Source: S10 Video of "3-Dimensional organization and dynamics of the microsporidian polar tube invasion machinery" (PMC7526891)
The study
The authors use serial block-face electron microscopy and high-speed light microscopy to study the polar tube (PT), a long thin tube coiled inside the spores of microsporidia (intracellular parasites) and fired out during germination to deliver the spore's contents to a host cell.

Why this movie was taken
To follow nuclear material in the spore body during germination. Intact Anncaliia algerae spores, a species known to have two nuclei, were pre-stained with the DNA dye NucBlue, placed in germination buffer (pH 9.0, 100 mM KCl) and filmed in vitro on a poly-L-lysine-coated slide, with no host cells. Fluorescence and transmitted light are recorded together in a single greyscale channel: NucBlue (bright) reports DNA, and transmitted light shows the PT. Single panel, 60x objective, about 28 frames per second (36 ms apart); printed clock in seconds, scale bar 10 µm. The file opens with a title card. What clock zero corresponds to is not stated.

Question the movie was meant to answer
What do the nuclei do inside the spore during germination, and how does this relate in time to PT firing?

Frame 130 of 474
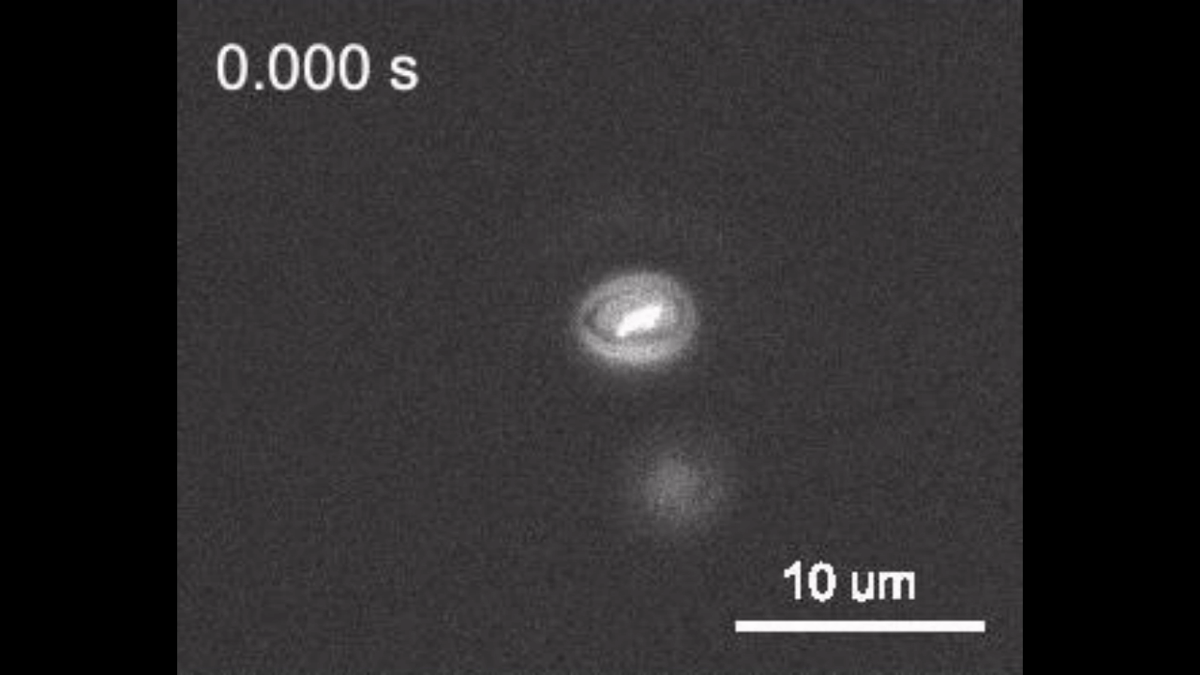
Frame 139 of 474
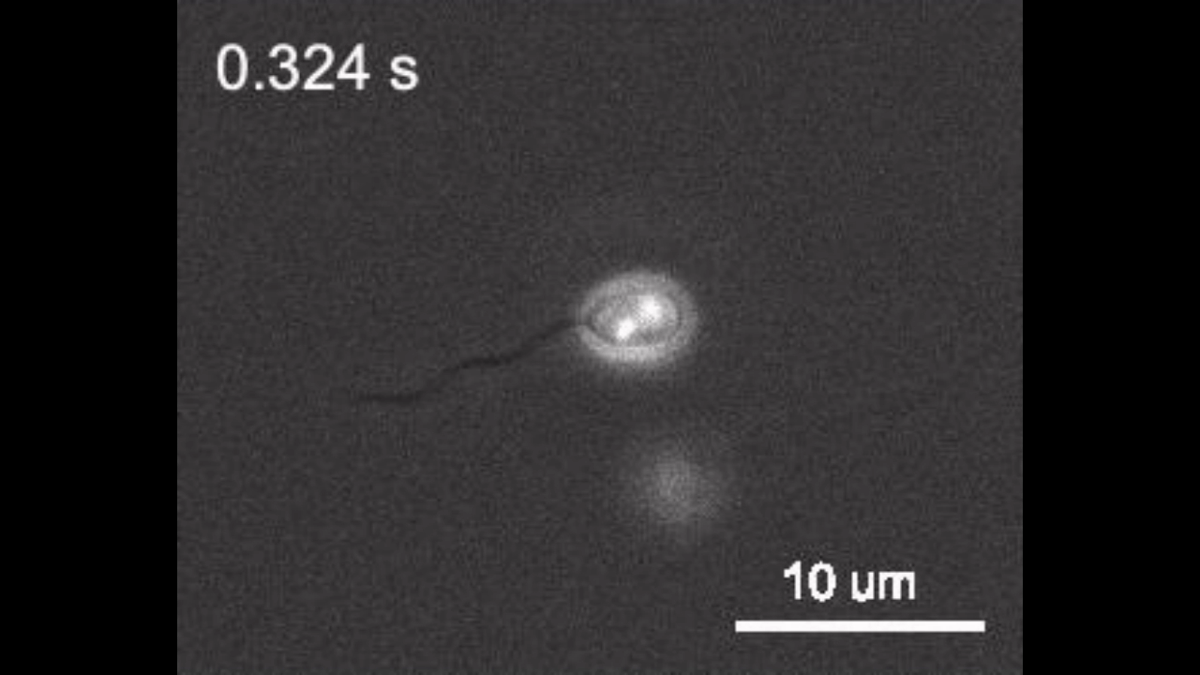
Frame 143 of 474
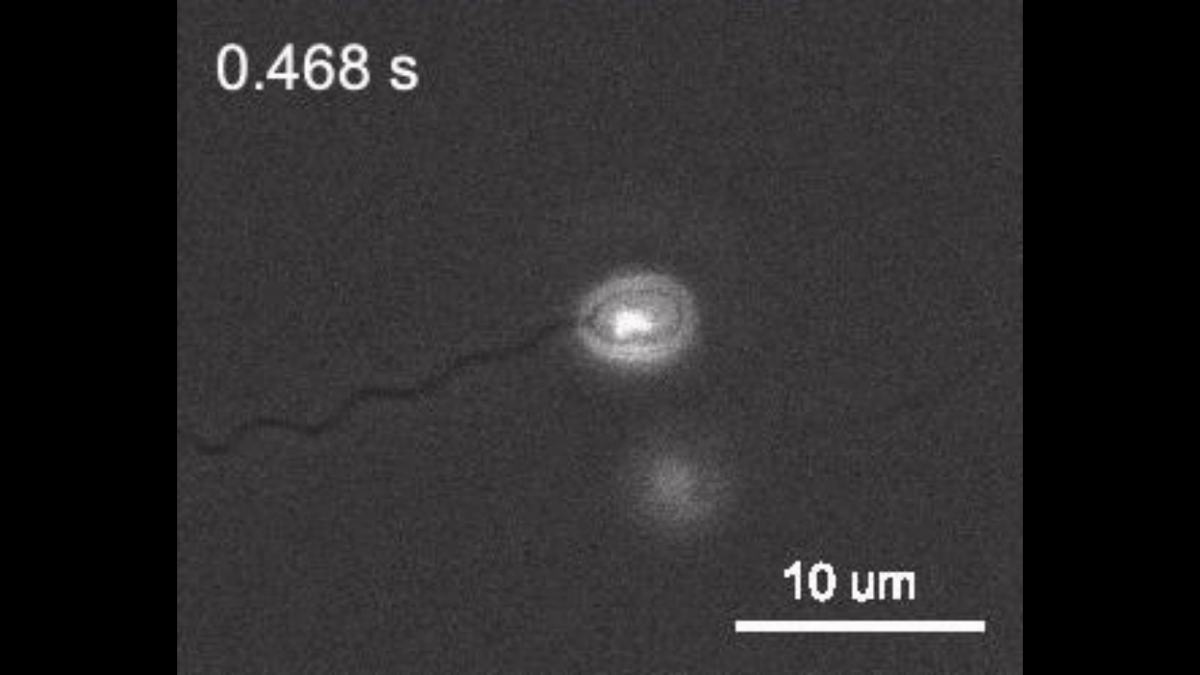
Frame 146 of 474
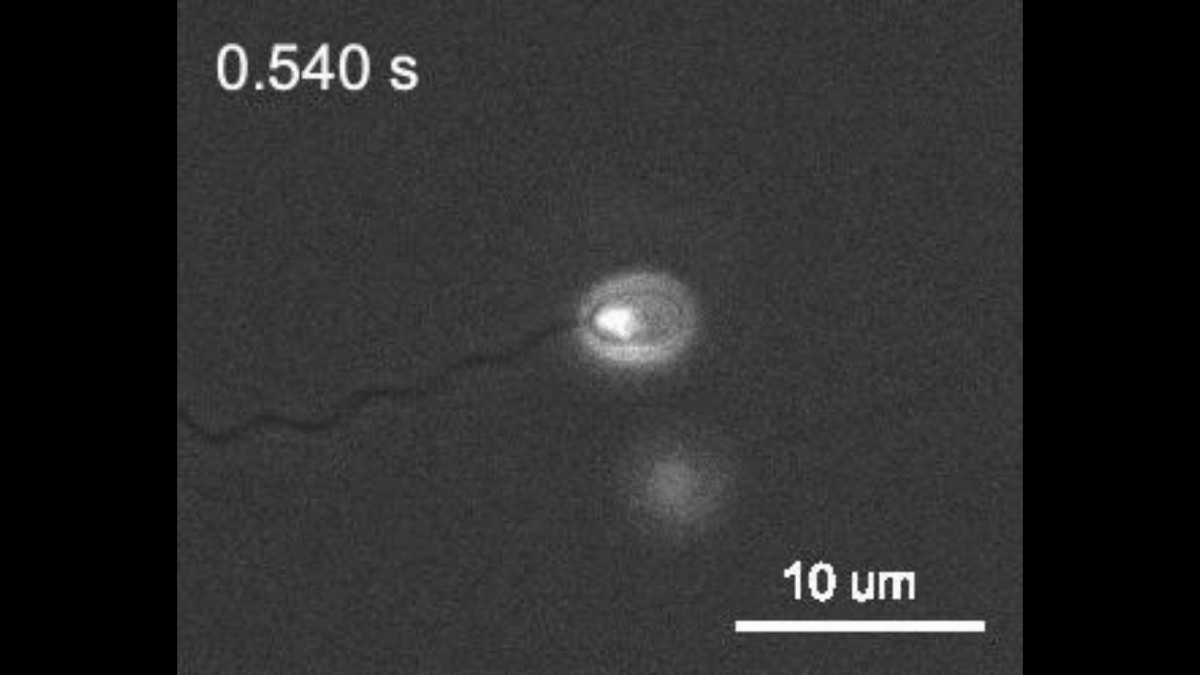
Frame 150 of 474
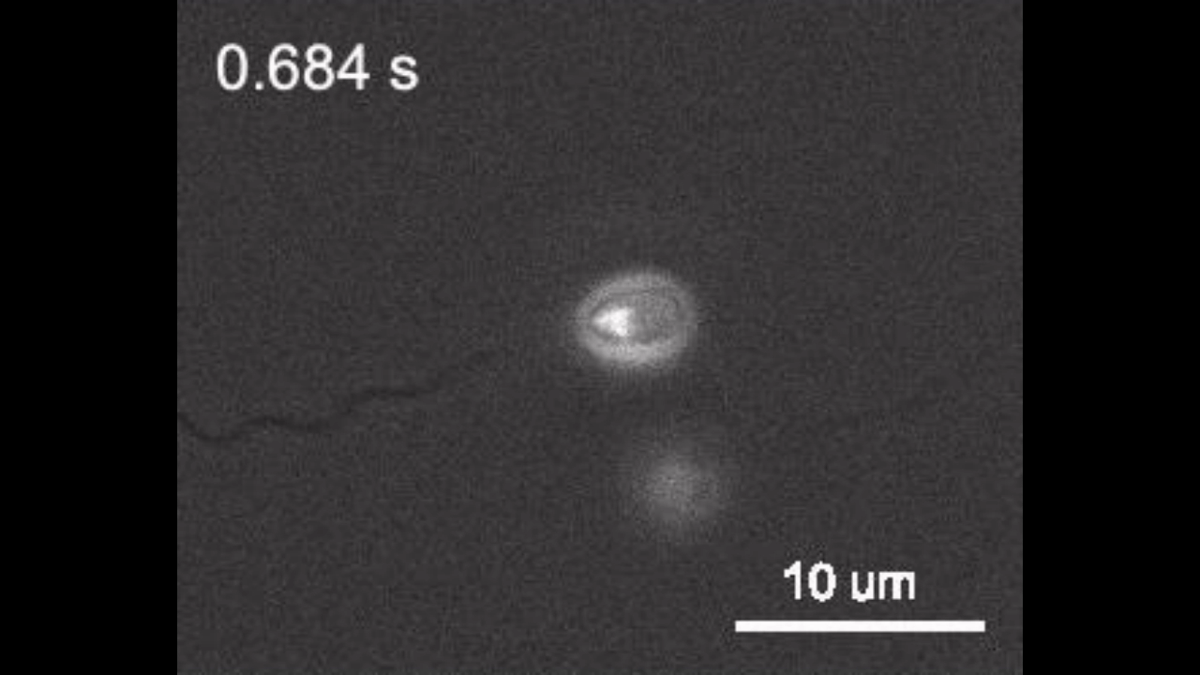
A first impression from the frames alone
The paired nuclei split and regroup while the tube is still extending, before any forward move. Seen: the single NucBlue bar is pinched in the same sampled frame in which the tube first appears (0.216 s). It forms two spots by 0.324 s and is one compact mass again by 0.468 s, all within the bar's original footprint. Established: Anncaliia nuclei are normally pressed together as a diplokaryon. Inference: uncoiling tube or a sudden pressure change may briefly shear the nuclear contact, and freed volume then lets the nuclei repack before staging. The background does not predict a reversible uncoupling. Rotation or tilt of a rigid pair could look the same.

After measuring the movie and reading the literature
Paired nuclei form two spots, then bunch, during firing
In the one microsporidian spore that could be measured, its two side-by-side nuclei resolve into two spots as the tube starts to fire and bunch together about a quarter of a second later, but the flat view cannot tell whether they come apart or only tilt, and the source paper already shows this.

What cannot be settled comes first. Whether the paired nuclei lose contact needs depth information and an envelope label, and neither exists for this movie. The evidence is one spore, one event.

In that spore the DNA is a single oblique bar in all six frames before firing. It starts to pinch at 0.216 s, when the tube is first plainly visible; a notch at the apex shows one frame earlier. The valley between two lobes deepens from 247-249 to 192 by 0.360 s, and the lobe centres move from 0.98 to 1.26 um apart, whatever clipping level or lobe width is assumed. By 0.468 s one compact mass is back, while the tube is still growing. The neighbour and background are steady.

Several measurements go against the first reading. Regrouping is not before forward movement: the centroid shifts 0.31 um toward the exit between 0.360 and 0.468 s, as the rear lobe closes on the front one. About 10% of the signal lies outside the starting footprint at the widest point. The lobes never part at level 195, and the tails of two blurred lobes account for the bridge. The overall length of the DNA signal does not grow, staying near 2.05 um until it shortens, so the ends were not visibly pulled apart. The starting shape is clipped, though fading the fitted shape does not reproduce the pinch; sharper assumed lobes reproduce part of it.

The front lobe sharpens as the rear dims and broadens, and their axis turns, suggesting movement in depth. I favour three-dimensional rearrangement with unknown shares of tilt and relative movement. The cause is untested.

Repeats are thin. S11 is saturated and S7 lacks DNA contrast. By eye, 1 of 2 further printed spores goes bar, two spots, bar; the other stays lobed and L-shaped until exit.

The source paper covers most of this. It reports two lobes and a brief rearrangement, perhaps caused by tube ejection; prints these frames with the nuclei numbered; and its model draws the nuclei overlapping before firing and apart during tube extension. Its micrographs show them adjoining in the dormant spore. The later papers opened add no test of uncoupling in the passages read. What is left is a spacing and timing curve from one spore.

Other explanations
Shares are exclusive and add to 100 with the best explanation.
1. True temporary loss of contact (first reader), 12%. For: spacing rises 28% and two spots resolve. Against: no gap at level 195; the bridge of 192 is what the tails of the two fitted lobes sum to, 195; total length does not grow; 1 of 2 printed extra spores does not regroup.
2. Pure tilt or rotation of a rigid pair, 20%. For: unequal focus of the lobes and turning; a 1.26 um pair tilted about 39 deg projects to 0.98 um (arithmetic). Against: the compact later mass would need a near end-on pair, yet stays bright; the overall length should also grow when a pair flattens, and does not.
3. Clipping plus fading exposes a pre-existing waist, 7%. For: clipped start, thresholded signal down 15% by 0.360 s, constant overall length, and lobes assumed narrower (1.5x amplitude) scaled to 0.6 give a 27-level dip. Against: the fitted start scaled by 0.6-1.0 leaves a dip of only 5-7 levels against about 50 seen, and fading alone should not move fitted centres by 0.28 um.
4. Drift, lamp, bleaching, splicing or refraction in the mixed channel, 1%. Neighbour 87.7-89.5 and background 54.5-55.2 are flat. Interior falls 153 to 138 and the ring 130 to 124, so brightness, not position, could be affected.

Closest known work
Nearest: PMC7526891 (opened; checks, figures above), same movie: lobes, rearrangement, suggested cause, separated nuclei drawn in the model. Left as new: only a spacing-and-timing curve from one spore and the order spread, then bunch.
PMC10942582 (opened at nuclear passages): A. algerae energetics and SBF-SEM of three germination states including nuclei; exit and buckling discussed, no temporary split in the passages read.
PMC10865828 (opened at nuclear passages): N. bombycis, fixed, one of the paired nuclei just entering the tube; no dynamics inside the spore.
PMC10931468 (opened by keyword only): V. necatrix tube and cargo ultrastructure; no passage on nuclei found.
PMC10381864 (opened at nuclear passages): review calling nuclear rearrangement in germination poorly understood.
Six searches returned no title or opening on reversible uncoupling.

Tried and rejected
Splicing: unique frames consistent. Fading alone: simulated. Lamp, bleaching: flat controls. Clip level and lobe-width assumptions: spacing unchanged. S11 as repeat: saturated. S7 as control: no DNA contrast. Fits after 0.52 s: discarded where the second component jumps to the spore rim. A first fit-robustness run gave no output and was rerun in lighter form. DNA conservation: untestable, clipped and mixed with transmitted light.

